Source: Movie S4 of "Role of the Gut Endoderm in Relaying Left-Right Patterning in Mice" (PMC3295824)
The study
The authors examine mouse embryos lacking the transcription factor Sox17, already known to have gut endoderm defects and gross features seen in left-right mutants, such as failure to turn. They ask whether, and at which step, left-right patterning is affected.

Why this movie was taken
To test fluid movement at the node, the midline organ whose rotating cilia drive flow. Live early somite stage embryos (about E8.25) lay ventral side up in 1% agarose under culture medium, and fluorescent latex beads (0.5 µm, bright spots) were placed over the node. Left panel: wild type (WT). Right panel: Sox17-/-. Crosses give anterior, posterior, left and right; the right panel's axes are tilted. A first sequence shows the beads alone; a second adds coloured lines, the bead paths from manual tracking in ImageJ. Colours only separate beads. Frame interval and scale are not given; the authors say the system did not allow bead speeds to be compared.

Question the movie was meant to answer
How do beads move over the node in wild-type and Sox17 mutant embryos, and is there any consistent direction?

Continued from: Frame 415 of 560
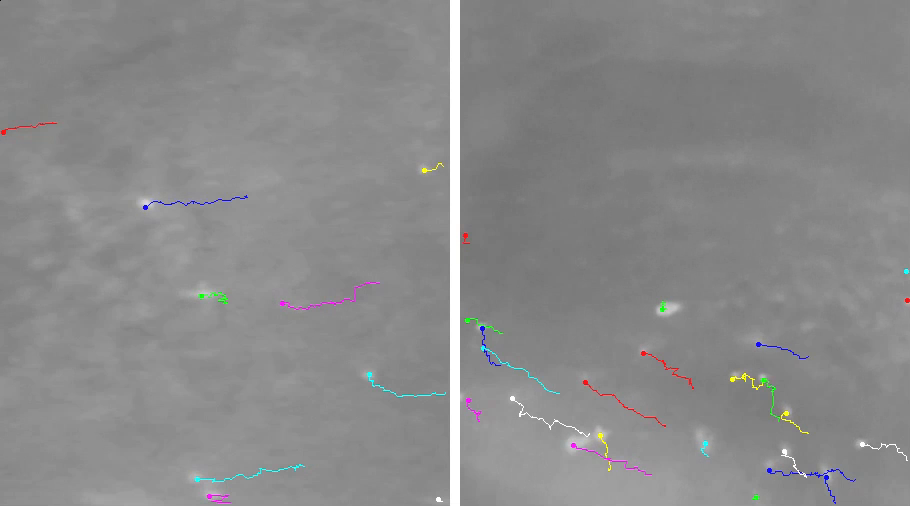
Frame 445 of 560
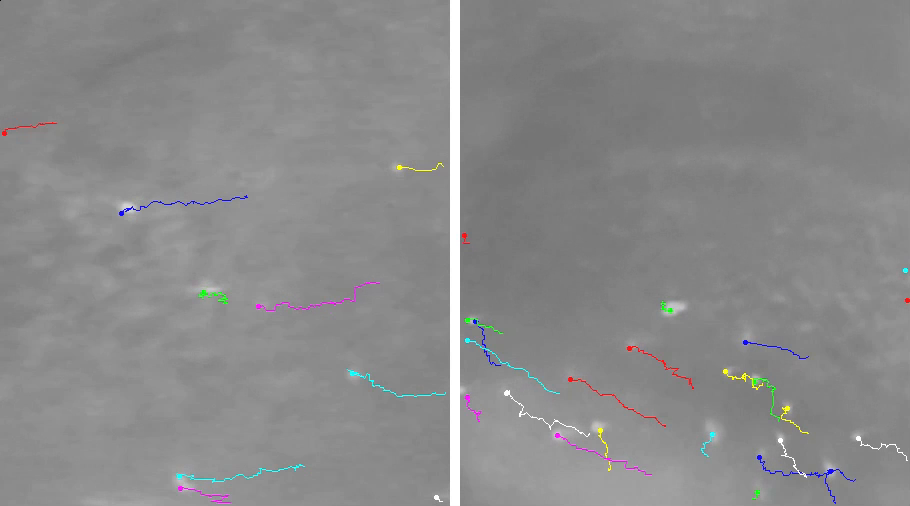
Ciliary flow still carries free wild-type beads to the embryo's left, and the newly entered right-edge bead now travels about as far as two others ahead of it, so transport spans the field. The trailing bead of the anterior pair covers most ground and draws almost level with its partner. Since each has led at different times, their relative speed probably changes with depth. Between these moving beads, the smeared one makes no leftward gain, consistent with continued trapping near the surface.

In the Sox17 mutant, the central beads and one body of the anterior pair keep gaining leftward, widening that pair's gap. Several beads farther right and anterior, and the elongated body, move mainly or purely posteriorly; none makes a clear rightward gain once the tilted axes are applied. This probably reflects local swirling, depth or position near the pit's edge rather than a reversed stream. The isolated body's mark jumps right farther than the body itself shifts, so much of that step is probably manual tracking. The marked beads at the far right edge remain nearly still and may be stuck or outside the ciliary flow.

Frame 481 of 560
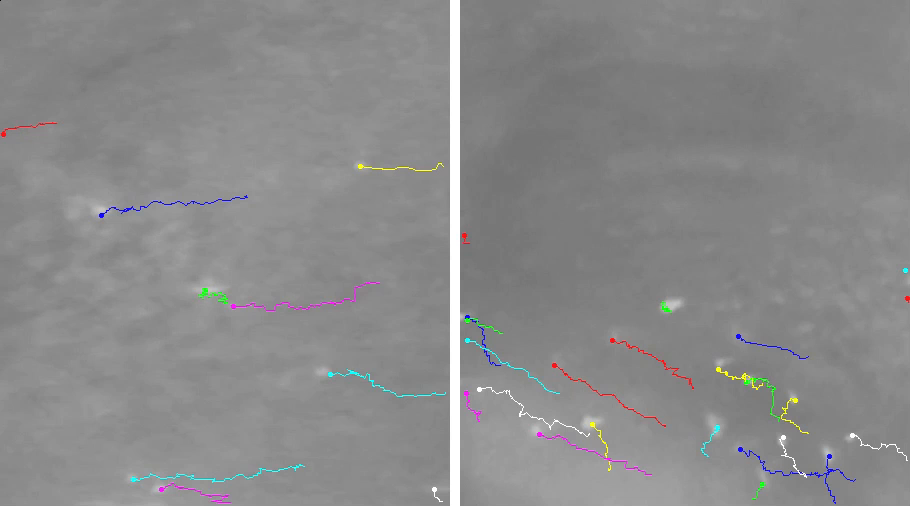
Ciliary flow keeps carrying free wild-type beads to the embryo's left, but still at different rates. In the anterior pair, which had drawn almost level, the bead that was in front pulls away again, moving more than twice as far as its partner and taking a clear lead, supporting fluid layers of different speed. The recently entered right-edge bead goes nearly as far. The bead posterior to the smeared one hesitates, then advances in short steps, while the smeared bead rocks in place with no net gain, so it is probably still held near the surface. A newer bead at the anterior right corner has so far moved mainly posteriorly.

In the Sox17 mutant, the central and left-hand beads still gain leftward, nearly along the axis. The elongated body and a few anterior right-hand beads move mainly posteriorly, with almost no left-right gain, but one close by clearly goes left. The tilted axes do not explain this mixture, which fits differing depth or local swirling better than a reversed stream. Net leftward transport persists.

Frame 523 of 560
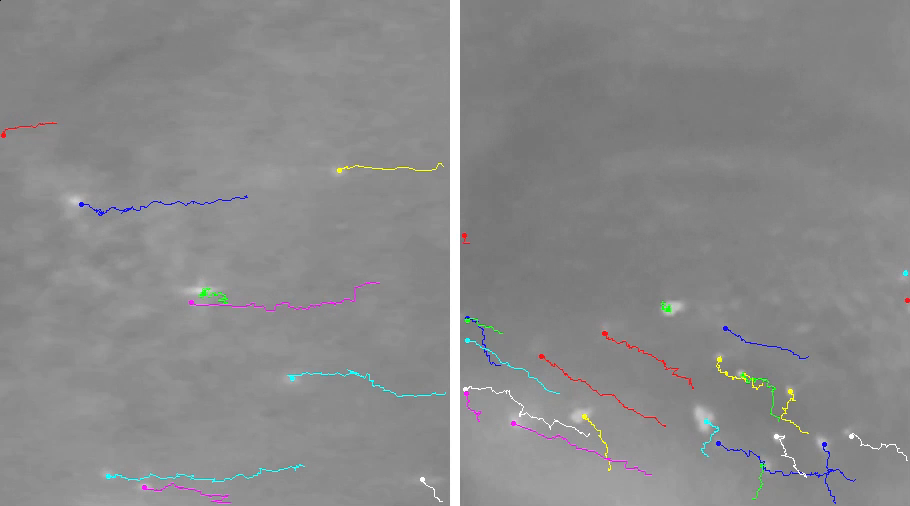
Ciliary flow in the wild type carries the faint right-side bead leftward past the smeared one, which rocks with no net gain. Two beads side by side, one sweeping by and one staying put, strongly suggest that the smeared bead is held or lies in very slow fluid near the cilia. The right-edge bead moves left almost as far. The leader of the anterior pair widens its lead, while the bead posterior to the smeared one veers posteriorly as it advances. The newest bead at the anterior right corner now gains leftward as much as posteriorly, so its earlier path was not a lasting exception.

In the Sox17 mutant, the central and left-hand beads keep moving almost straight left, and the elongated body now turns directly left too, so its posterior heading was again temporary; tumbling or changing depth could explain it. One or two right-hand beads move mainly posteriorly, while the isolated body and far-right beads barely shift. Net leftward transport still persists.

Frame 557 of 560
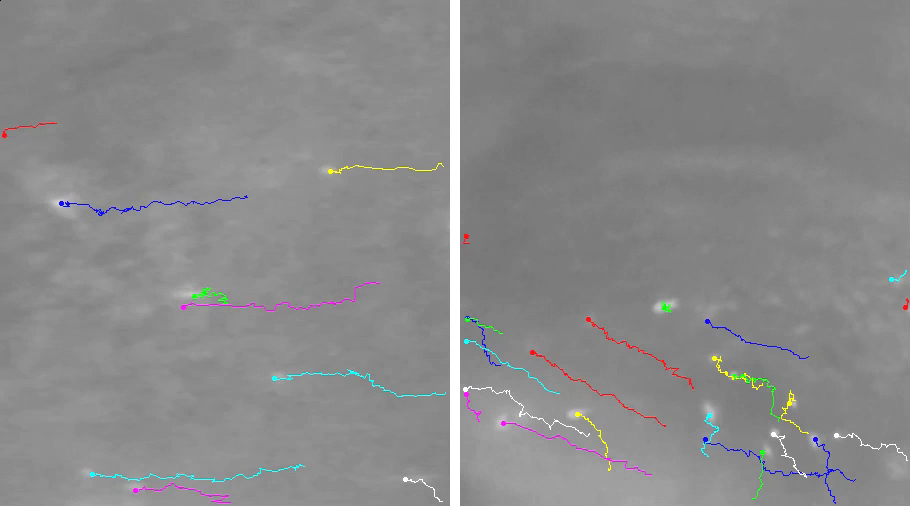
Ciliary flow carries every mobile wild-type bead to the embryo's left until the recording ends. The bead posterior to the smeared one goes farthest, mostly early, then jitters. The faint bead slows just after passing the smeared bead, which creeps left at least as far, so that bead is loosely held rather than fixed.

In the Sox17 mutant, central and some right-hand beads still gain leftward, nearly along the axis. One far-right bead that I thought might be stuck edges left and anteriorly, but only slightly more than the tissue itself creeps, so it is at best weakly mobile. Another right-hand bead doubles back anteriorly and to the right, and the elongated body goes posteriorly, but no reversed stream forms.

Net leftward transport in this embryo suggests that Sox17 loss does not abolish nodal flow. Any left-right defect would then more probably arise later, perhaps in sensing flow or in passing the signal through endoderm to lateral mesoderm, which beads cannot test. Slow bulk drift and a subtler weakening of flow remain possible.

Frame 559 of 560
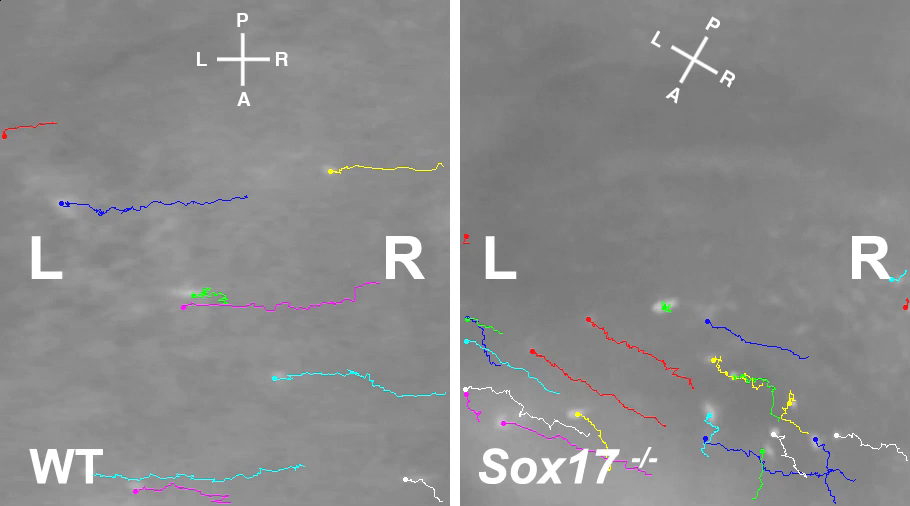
No bead moves in either embryo as the axis labels return, so this is a held final image and adds no new test of the cilia. The axes do, however, sharpen the reading of the completed paths. In the wild type, long tracks run almost straight along the left-right axis. In the Sox17 mutant, that axis is tilted by roughly 30°, and the longest tracks lie within about 15° of it, so those beads moved nearly directly to the embryo's left.

Every free mutant bead with a full track ends to the left of where it started. A minority of shorter tracks, mostly anterior and on the right, run diagonally left and posteriorly, and the elongated body and one neighbour end mainly posterior, probably reflecting depth or position. The embryo's own creep, left and mostly anterior, is only about a tenth of the longest paths and cannot account for them.

Working nodal cilia without Sox17 are thus the best explanation, which points to a defect downstream of flow. One embryo per genotype, possible bulk drift of the medium and uncompared speeds still leave subtler flow weakening open.

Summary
In other mouse embryos, tilted rotating cilia on the node floor drive leftward fluid flow. Node-edge cells sense this flow, biasing Nodal signalling to the left lateral mesoderm. Here, beads report only the flow step.

After a held opening image (frames 1-5), free beads drift toward the embryo's left in both genotypes by frame 25 and continue to frame 281. Wild-type beads make nearly straight leftward runs at uneven rates, while one smeared bead advances intermittently. Read against its axes, tilted by about 30°, the Sox17 mutant carries most free beads almost straight left too, but a minority, mostly on the anterior right, go diagonally or mainly posteriorly. The mutant embryo itself creeps slowly left and anteriorly, by about a tenth of the longest bead paths. Its isolated bright body hardly moves and does not share that creep, so it is not firmly fixed to the tissue.

Frames 283-559 replay the same recording with tracks, so they clarify but do not replicate the result. By frame 559, long wild-type paths follow the left-right axis, and the mutant's longest paths lie within about 15° of its tilted axis. The cilia are not resolved here, but another movie of the study (Movie S3) shows cilia beating in wild-type and mutant nodes, and working nodal cilia best explain this shared direction.

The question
Beads move mainly to the embryo's left in both genotypes. Frames 25-281 show this without tracks, frames 299-557 show the paths building, and frame 559 compares them with the axes. All free mutant beads followed end to the left of where they began; several also gain posteriorly, a few mainly so, but no rightward stream forms.

The movie answers the direction question clearly for these two embryos: leftward bead transport over the node does not require Sox17. It answers only partly whether mutant flow is fully normal, because speeds cannot be compared, slow bulk drift of the medium lacks a control, and one embryo per genotype is shown. Movement of the embryo itself is too small to explain the paths. The result suggests that a left-right defect would arise after flow generation, but does not test sensing or signal transfer.

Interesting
1. The smeared wild-type bead stretches along the left-right axis and rocks with little net gain, while a free bead passes beside it (frames 481-557). It may be loosely held among beating cilia. Confidence is low to moderate, since odd-shaped debris, a focus-dependent optical stretch or slow near-surface fluid could contribute. High-speed imaging with labelled cilia would test this.

2. Neighbouring wild-type beads change relative speed. In the anterior pair, one bead passes its partner soon after frame 107 as the partner briefly doubles back; the two then nearly touch around frame 165 and part again with the same bead in front. Flow probably varies with depth, so cells at the node's edge may experience different forces from those higher fluid reports. Confidence is moderate; three-dimensional bead tracking could map it.

3. Mutant headings fan out: central paths run left, while some anterior and right-hand beads move diagonally or mainly posteriorly (frame 559), and this remains after correcting for the tilted axes. It could mean altered node shape or cilia orientation, but bead loading, clumps, adhesion or position outside the node could also explain it. Confidence in a genotype effect is low. Matched bead densities in many embryos, paralysed-cilia controls, and staining of cilia and node borders would separate these possibilities.

